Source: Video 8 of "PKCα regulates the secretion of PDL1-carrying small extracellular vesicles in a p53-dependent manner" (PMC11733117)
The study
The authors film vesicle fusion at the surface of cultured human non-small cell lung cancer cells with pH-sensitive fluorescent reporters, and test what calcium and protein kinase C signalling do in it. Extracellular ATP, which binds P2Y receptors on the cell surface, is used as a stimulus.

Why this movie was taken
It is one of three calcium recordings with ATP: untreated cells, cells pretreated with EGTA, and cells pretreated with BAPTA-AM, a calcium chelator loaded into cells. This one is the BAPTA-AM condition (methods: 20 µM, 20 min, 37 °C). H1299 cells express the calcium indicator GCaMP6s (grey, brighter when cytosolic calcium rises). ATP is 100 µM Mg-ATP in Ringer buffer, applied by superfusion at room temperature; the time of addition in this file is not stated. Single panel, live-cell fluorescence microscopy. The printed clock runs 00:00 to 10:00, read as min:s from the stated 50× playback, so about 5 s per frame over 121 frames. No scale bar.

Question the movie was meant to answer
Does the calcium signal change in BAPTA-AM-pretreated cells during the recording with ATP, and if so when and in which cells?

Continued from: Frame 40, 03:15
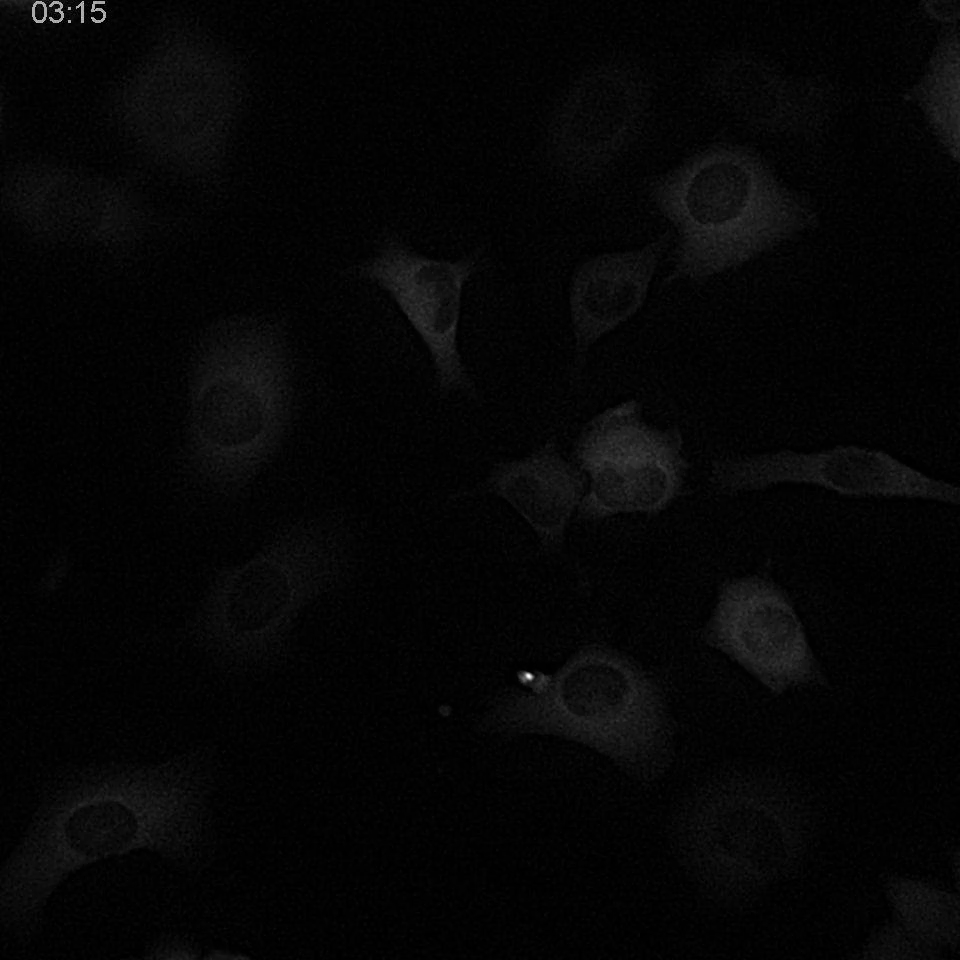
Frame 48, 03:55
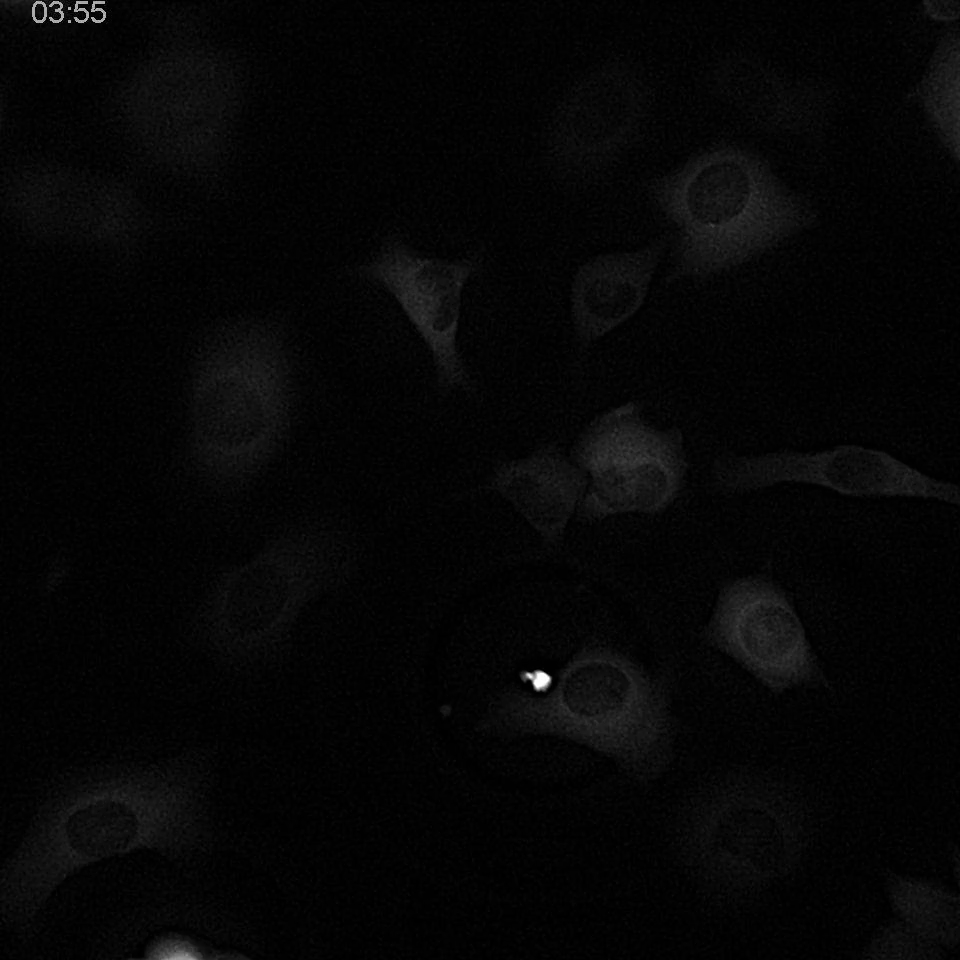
Two structures show abrupt calcium rises, and two spread cells are just starting to follow. Between 03:30 and 03:35 the rounded body in the clump flares at least fivefold, enough to clip the display, and stays intense. The lower-edge structure begins by 03:40 and is near its maximum by 03:50. Both were also bright at the start of the recording, so this is their second rise. By 03:55 GCaMP6s has gained a little over 10% in the cell beside the clump and in the cell at the lower left, next to the lower-edge structure; the other spread cells stay at rest.

The two flares within 15 seconds suggest a shared trigger, and ATP is a reasonable guess. The untreated cells flared at about 03:05, so these rises would be late by half a minute, as if their calcium had first to fill BAPTA. They may instead hold little BAPTA, and a damaged membrane leaking in calcium would also give a lasting rise. The cytoplasm touching the body briefly looks darker, which is a halo from its glare rather than calcium loss.

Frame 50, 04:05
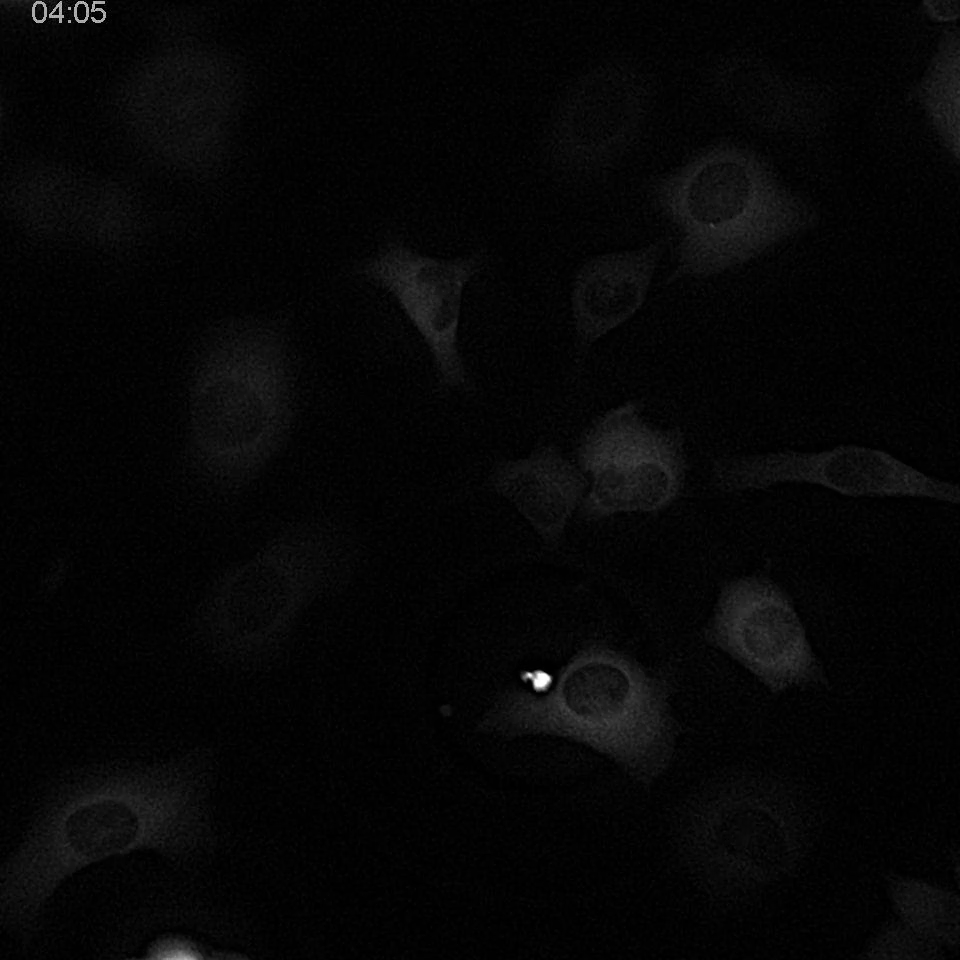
Calcium is rising in two spread cells at once. In the ten seconds to 04:05, GCaMP6s in the cell beside the clump climbs to about 1.7 times its level before 03:30, and the cell at the lower left reaches about 1.4 times. In the cell beside the clump the nucleus rises by the same factor as the cytoplasm, and its tail, centre and far side all rise in the same frames, so no wave from the clump side can be resolved at 5-second sampling.

Focus does not explain this: the lower left cell brightens while its nuclear border blurs. Glare from the bright body does not either, because the body is already past its peak. A rise this gradual is what partial buffering would produce, with BAPTA capturing much of the incoming calcium and free calcium climbing as the chelator fills. The polygonal cell gains about 5%, which may be a trace response; the touching pair and the rest gain nothing, perhaps because they hold more BAPTA or respond less.

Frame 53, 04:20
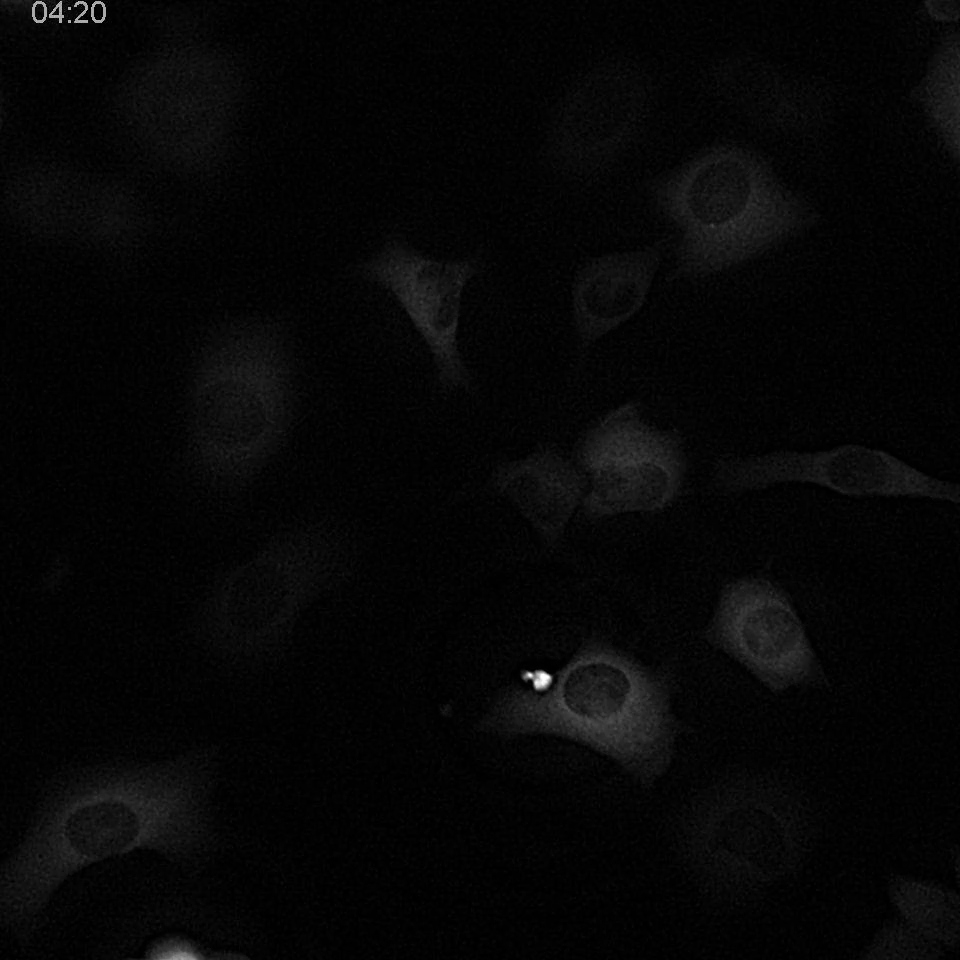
Both responding spread cells keep gaining calcium. By 04:20 GCaMP6s has doubled in the cell beside the clump, to about 2.2 times baseline in cytoplasm and nucleus alike, and has reached about 1.7 times in the cell at the lower left. The climb is slowing in both. The lower left cell continues to lose nuclear sharpness as it brightens, so a focal shift is not the source.

The rounded body and the lower-edge structure do the reverse and are already dimming; the body shows internal texture again. They rose first and turn first, while their spread neighbours are still rising, so light spilling from them cannot be what brightens those cells. The slow climb fits calcium entering a cytosol where BAPTA is gradually being used up, rather than an unopposed burst from the ER. The touching pair and most other spread cells stay near baseline, so the response is strongly uneven between cells that had the same treatment.

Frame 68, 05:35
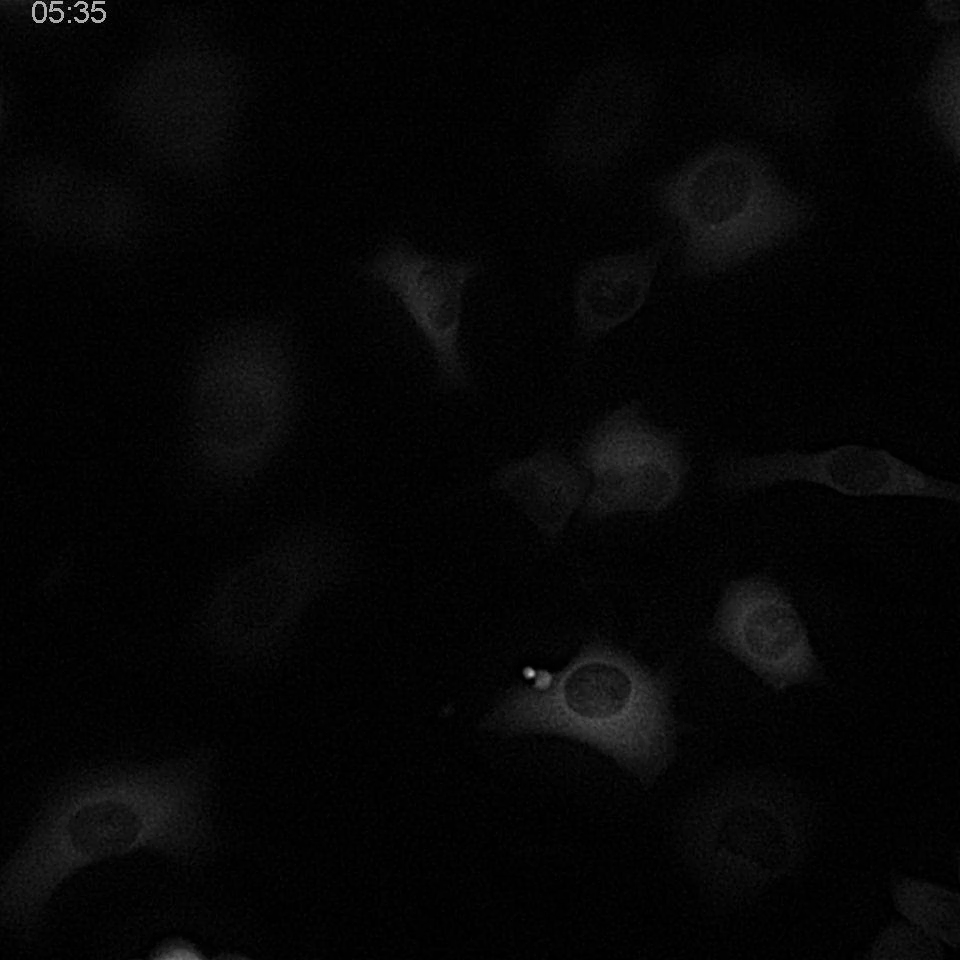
The calcium rise in the two spread cells peaks and turns in this interval. GCaMP6s in the cell beside the clump reaches about 2.5 times baseline near 04:40 to 05:00, and the cell at the lower left about 1.9 times near 05:00. By 05:35 they have eased only to about 2.3 and 1.7 times. The polygonal cell's small gain is gone. The touching pair and the remaining cells never leave baseline.

The rounded body is down to half its peak by 04:55 and is dimmer than the bright particle beside it by 05:35; the lower-edge structure reaches half by about 05:30. The sensor releases calcium within a second or so, so these minute-long falls track calcium removal by pumps or uptake. Parallel recovery in separate structures fits a transient stimulus better than lasting membrane rupture, though sensor leakage could contribute in the body.

In the untreated recording nearly every cell jumps within about 10 seconds, far above the rises here. A peak that takes about a minute and stays this small is what a chelator-loaded cytosol should give.

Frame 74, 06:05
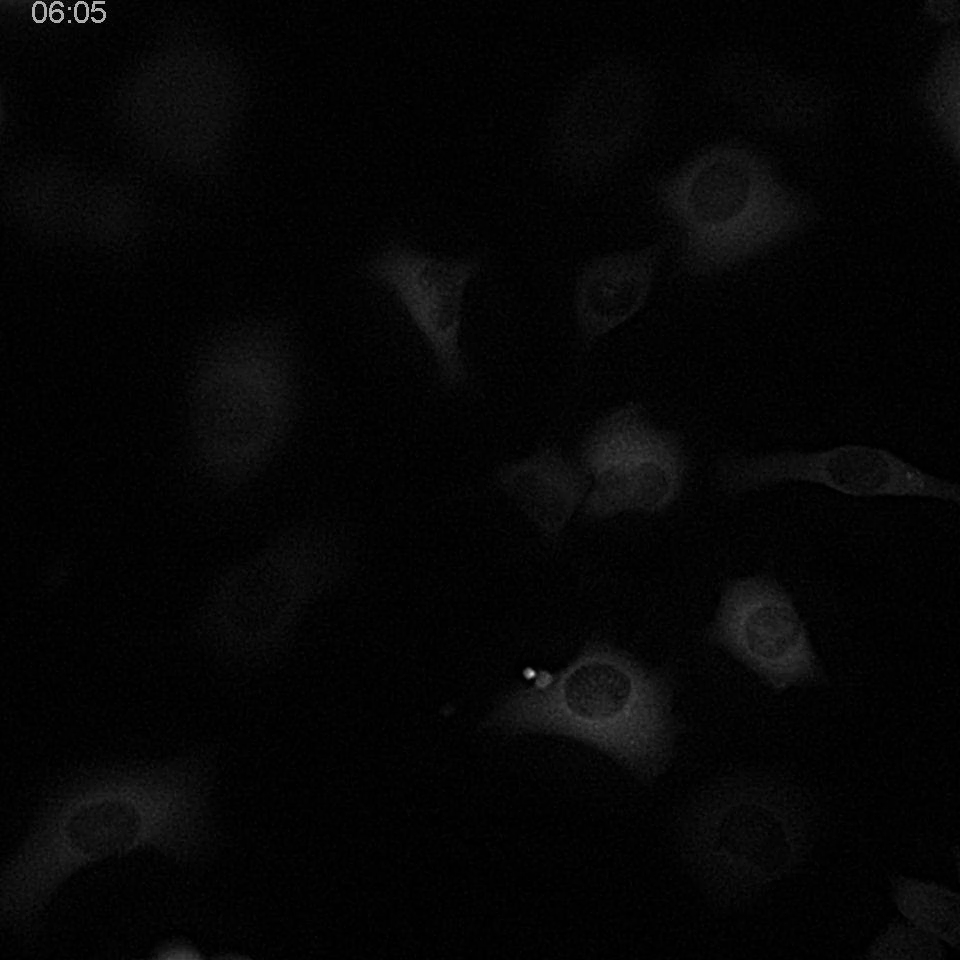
Calcium is now falling in all four responding structures, and no other cell starts a rise. From 05:35 to 06:05 GCaMP6s in the cell beside the clump drops from about 2.3 to 1.9 times baseline, and in the cell at the lower left from about 1.7 to 1.4 times. The first cell keeps its nuclear border as sharp as before, so the loss is calcium clearance rather than focus.

The rounded body falls only a little further and shows a mottled interior, while the bright particle touching it stays bright, as expected if the particle does not report calcium. The lower-edge structure is down to about twice its baseline. Common decline in cells and structures far apart suggests that the stimulus or the calcium supply is fading, with pumps and perhaps BAPTA clearing the rest. The touching pair and the polygonal cell stay quiet, which fits effective buffering if ATP is present, but its arrival is still inferred.

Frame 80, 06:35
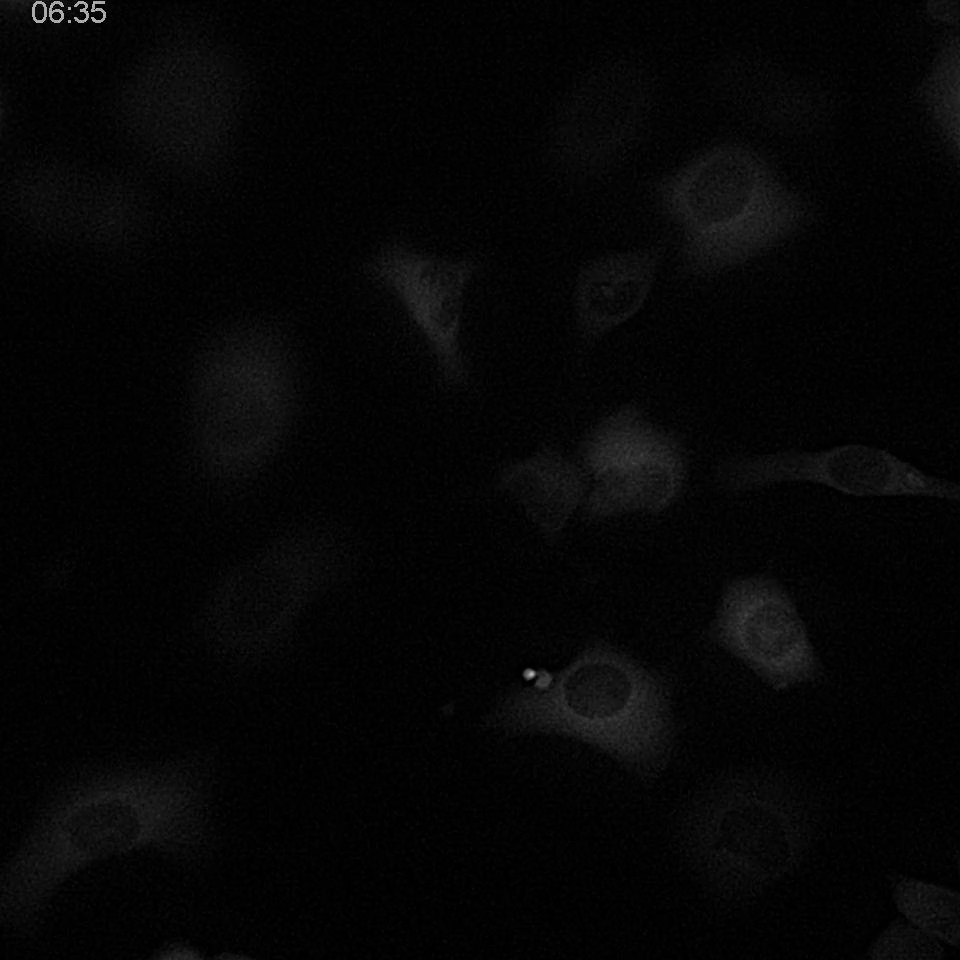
Most of the calcium response has been cleared by 06:35. The cell beside the clump passes through half of its gain at about 06:15 and is now at about 1.5 times baseline; the cell at the lower left passed half at about 06:05 and is near 1.2 times. Cytoplasm and nucleus fall together. Each rise therefore lasted about two minutes above half-height, far longer than the sensor's own response, so its shape reflects the cell's calcium supply and removal.

The lower-edge structure loses most of its remaining signal and barely stands out. The rounded body changes little and has nearly recovered. The perinuclear rim of the cell beside the clump softens slightly, but a focal change this small would not remove a quarter or so of its signal in 30 seconds while the touching pair holds steady. The pair, the polygonal cell and the elongated cell show no flare at any 5-second sample.

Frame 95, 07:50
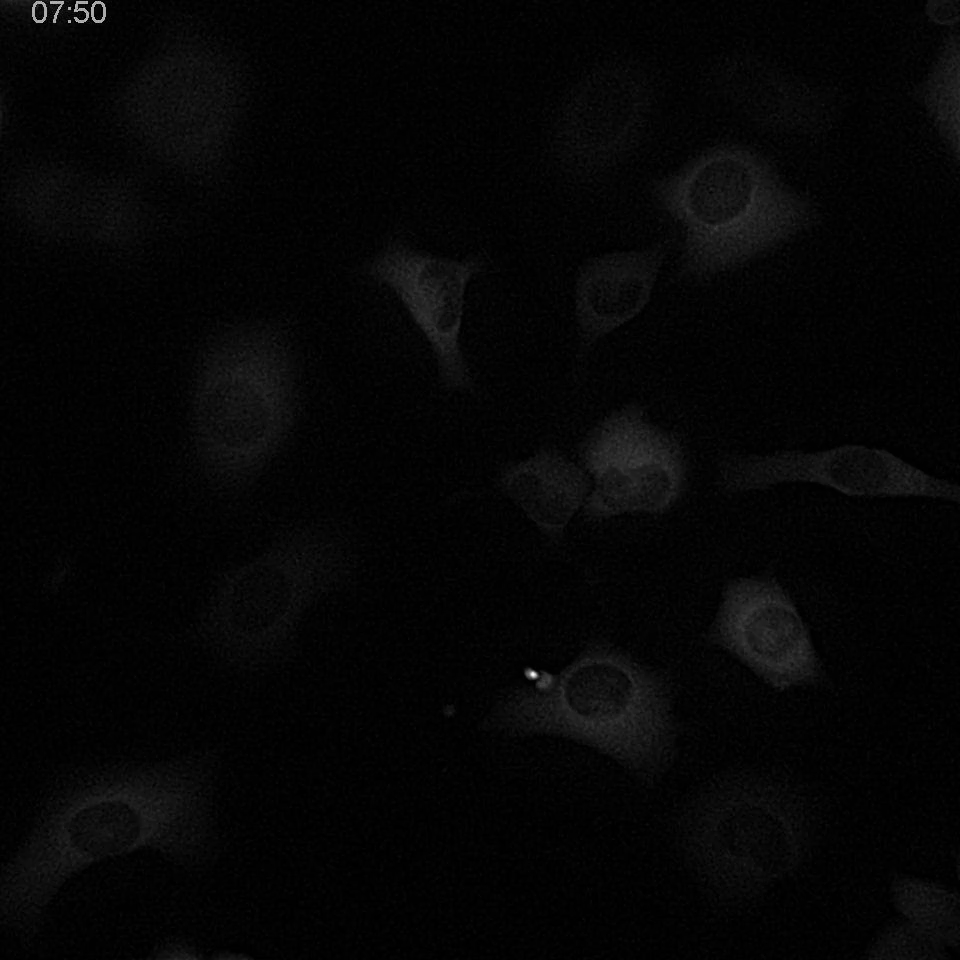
The responding cells are settling back toward rest. GCaMP6s in the cell beside the clump eases from about 1.5 to 1.3 times its level before the rise by 07:50, and the cell at the lower left is nearly flat at about 1.2 times. No spread cell flares again, and no wave appears.

Between 07:40 and 07:50, nuclear borders and thin edges sharpen together in cells that do not touch, and the triangular and elongated cells gain about 10%. This is a focus change, not a calcium response. The refocused view confirms that the cells keep intact outlines and sensor-poor nuclei, so the silence of the non-responders is unlikely to come from widespread cell death or sensor loss.

The rounded body stays dim even as its neighbouring particle sharpens, and the lower-edge structure is back at baseline, so neither shows a further rise. One transient followed by recovery suggests that the trigger has faded, that the receptors have desensitised, or that the stores have not refilled; the movie cannot separate these.

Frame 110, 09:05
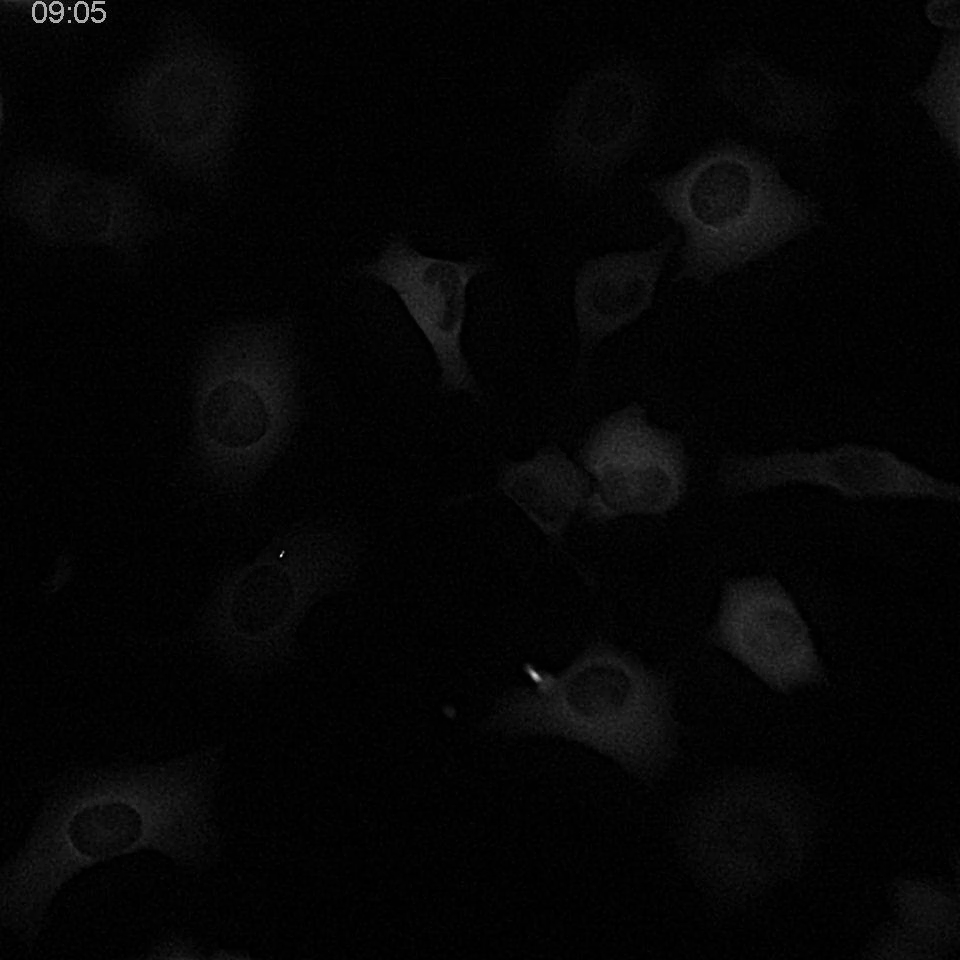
No cell starts a new calcium rise through 09:05, and the cell beside the clump has eased to about 1.2 times its level before the response. What changes is the level at which the cells are sampled. Between 08:15 and 08:30 the left-hand and upper-left cells gain crisp nuclear borders, while the cell beside the clump and the polygonal cell lose theirs. The polygonal cell's nucleus now nearly matches its cytoplasm, which could pass for a nuclear calcium rise. More likely, the focal plane has moved toward the substrate and includes cytoplasm beneath the nucleus. Fine processes that become visible near the touching pair, probably adherent protrusions or retraction fibres, support that direction.

In the clump, the rounded body is no longer distinct and the bright particle becomes a streak in the same step, much as it looked in the opening half minute, so this says nothing about calcium clearance. A tiny bright point over a faint left-hand cell appears only at 09:05. Without spread into the cytoplasm or persistence, it is probably a particle or detector event rather than a calcium puff.

